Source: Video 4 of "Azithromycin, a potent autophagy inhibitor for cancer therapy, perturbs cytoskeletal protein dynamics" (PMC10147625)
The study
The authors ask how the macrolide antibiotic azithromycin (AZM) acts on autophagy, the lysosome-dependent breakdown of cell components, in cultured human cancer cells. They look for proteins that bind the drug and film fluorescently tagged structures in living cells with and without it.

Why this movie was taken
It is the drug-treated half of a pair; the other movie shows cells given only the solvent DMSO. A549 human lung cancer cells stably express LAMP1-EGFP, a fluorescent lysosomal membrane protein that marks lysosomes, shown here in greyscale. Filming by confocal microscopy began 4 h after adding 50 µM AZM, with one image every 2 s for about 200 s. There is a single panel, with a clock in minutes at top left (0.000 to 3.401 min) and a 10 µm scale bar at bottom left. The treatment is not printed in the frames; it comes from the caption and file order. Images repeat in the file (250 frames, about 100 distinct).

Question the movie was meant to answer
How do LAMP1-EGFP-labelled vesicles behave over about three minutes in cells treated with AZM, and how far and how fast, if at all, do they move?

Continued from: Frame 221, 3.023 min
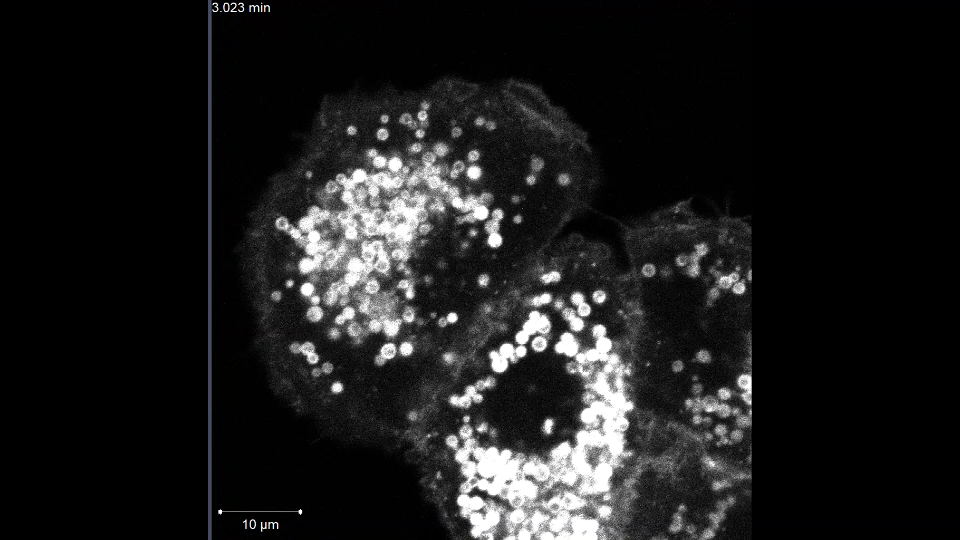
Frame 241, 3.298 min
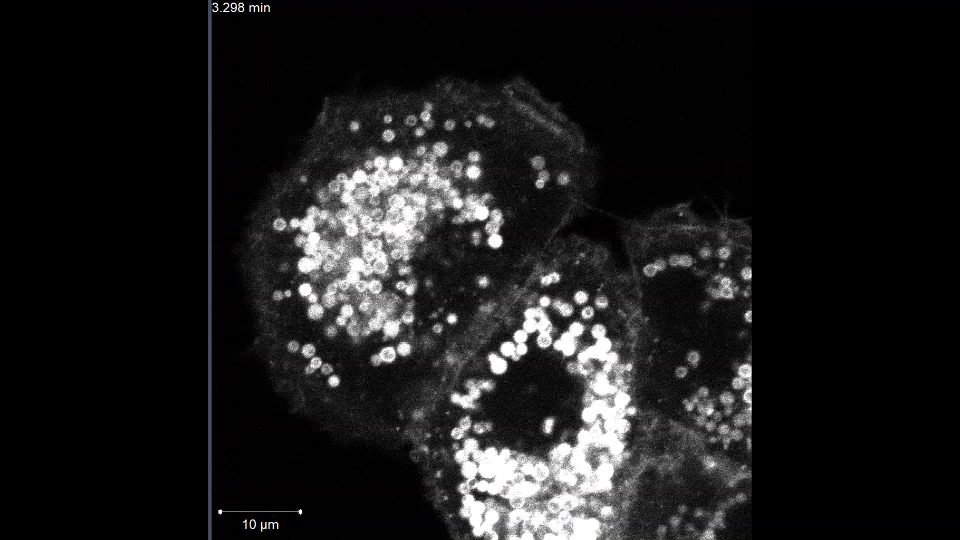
Lysosomes in the right-hand cell line up along the nuclear border while continuing to move in short, reversible steps. An irregular cluster at the top of that cell opens into a row of touching, rimmed vesicles over about the last 8 s, with individual shifts near 1 µm. They may share a microtubule, or the nucleus may guide their packing. The faint spot beside the bright vesicle there sharpens into a rim, supporting the earlier view that its partner had only left focus.

The long-paused vesicle and its neighbour first part to about 4 µm, then close to about 2.4 µm in roughly 8 s (0.2 µm/s), another reversal without fusion.

In the upper cell, the bright vesicle near the margin drifts about 0.8 µm toward the perinuclear mass. Near the edge facing the right-hand cell, a vesicle appears late as small ones nearby disappear; focal change or an unsampled fast run could explain this. Packed perinuclear lysosomes mostly hold, so most remain confined, with motility persisting in a minority.

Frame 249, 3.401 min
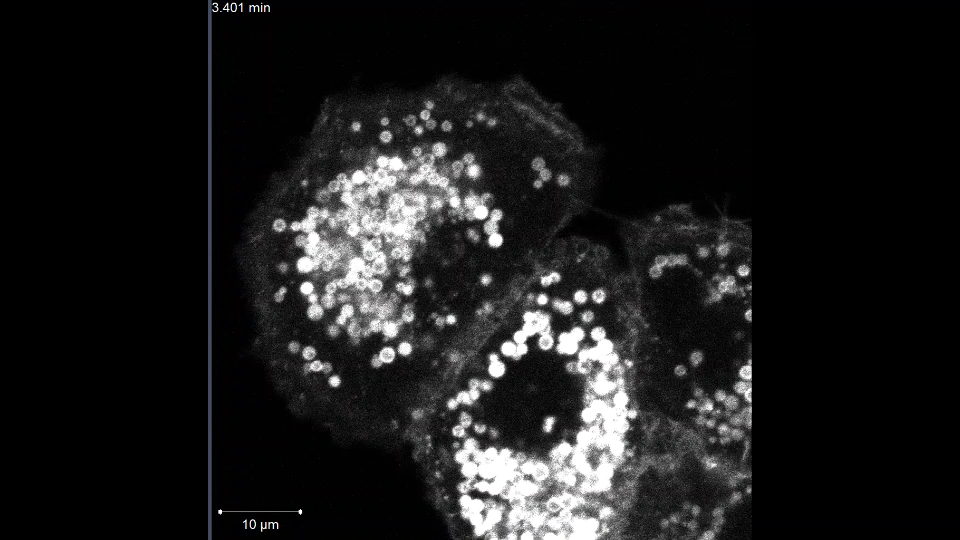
The lysosomes finish as they behaved throughout, making and breaking contacts with steps of about 1 µm or less and no clear run in these last 6 s. Beside the middle cell's nucleus, an irregular clump opens within about 4 s into a short chain of distinct vesicles, and just below it a touching pair parts to about 1.8 µm. In the upper cell, a small bright vesicle near the edge, which had been touching a rimmed neighbour, backs away slightly as that neighbour closes onto a larger one. In the right-hand cell, the row on the nuclear border tightens slightly, and the long-paused vesicle and its neighbour stay about 2.5 µm apart.

Over the whole movie, most lysosomes stayed confined and perinuclear, while a few made motor-like moves of 2–4 µm, up to about 0.6 µm/s, often reversing. Motors can therefore still pull some lysosomes after AZM. Crowding or altered motor recruitment could confine the rest; swelling alone slowed lysosome diffusion but not motor-driven runs in other cells (PMC3908945). Deciding whether AZM caused the confinement requires the DMSO movie.

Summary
LAMP1-EGFP marks lysosomes and late endosomes, which kinesin and dynein normally carry along microtubules in runs and pauses, helping them meet and fuse with autophagosomes. Four hours into AZM, these A549 cells contain many round lysosomes, often with a LAMP1 rim around a dim lumen, crowded beside or around the nucleus. In the DMSO movie the LAMP1 spots are mostly smaller (roughly half the apparent diameter among isolated ones), so enlargement is probably an AZM effect; accumulation of this weak base is a likely cause.

Most lysosomes stayed confined throughout, repeatedly making and breaking contacts. A minority travelled. In the right-hand cell, a lone vesicle ran one way, stalled, then reversed and covered about 3.7 µm by 0.550 min before a long pause; by 2.302 min another vesicle had run about 3 µm and stopped some 3 µm away. The two then met, stayed in contact for about 20 s until 2.783 min, and parted. In the upper cell, one vesicle moved about 2.6 µm inward by 1.546 min, and a bright one moved about 3 µm along the cell margin by 2.096 min. Motors therefore probably still pull some lysosomes, while crowding or altered motor recruitment could confine the rest.

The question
The movie answers this largely. Most labelled vesicles jostle or rearrange by roughly 1 µm or less. A large bright vesicle beside the upper cell's perinuclear mass and another bordering the middle cell's nucleus keep nearly the same positions from 0.000 to 3.401 min. A minority make intermittent moves of about 2–4 µm, at up to about 0.6 µm/s, shown best at 0.550, 1.546, 2.096 and 2.302 min, and some reverse. Such speeds match motor-driven lysosomes elsewhere, where swelling slowed diffusion but not active runs (PMC3908945).

Compared with DMSO, positions persist longer. A LAMP1 spot is still found within 1 µm of a well-separated vesicle's place after about 8 s in 75% of cases with AZM and about 60% with DMSO, and after 16 s in 67% and about 50%. Typical displacements of trackable isolated vesicles are alike (about 0.2 µm in 8 s), so the difference lies in the more mobile minority. Movement is thus reduced but not abolished. This is one field per condition, and the smaller, dimmer DMSO vesicles are lost from focus more easily; dense packing and 2 s sampling can also hide fast runs.

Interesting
Contacts rarely end in visible fusion. Many vesicles touch, pivot and part within seconds, and even a contact of about 20 s ended in separation (2.44–2.78 min). The best-looking fusion candidate, a bright round body at 1.786 min, is better explained by focus, and a small vesicle at its side was later left behind. Docking or fusion may be inefficient, or crowding may simply cause chance contacts. Confidence is high for the transient contacts, low for the cause. Two-colour lumenal dye mixing, with and without AZM, would test it.

A LAMP1-positive body within the middle cell's dark nuclear area holds position from start to finish. It may be one or more lysosomes trapped in a nuclear invagination, or pressed above or below the nucleus. Its stability is clear, its location uncertain; z-stacks with a DNA dye and a lamin marker would resolve it.

LAMP1 also outlines the plasma membrane and its ruffles, in DMSO cells as well. Lysosomal exocytosis or spillover of overexpressed LAMP1 could explain this; I favour overexpression, with low confidence. Surface staining of endogenous LAMP1 and β-hexosaminidase release, compared with DMSO, would help separate them.

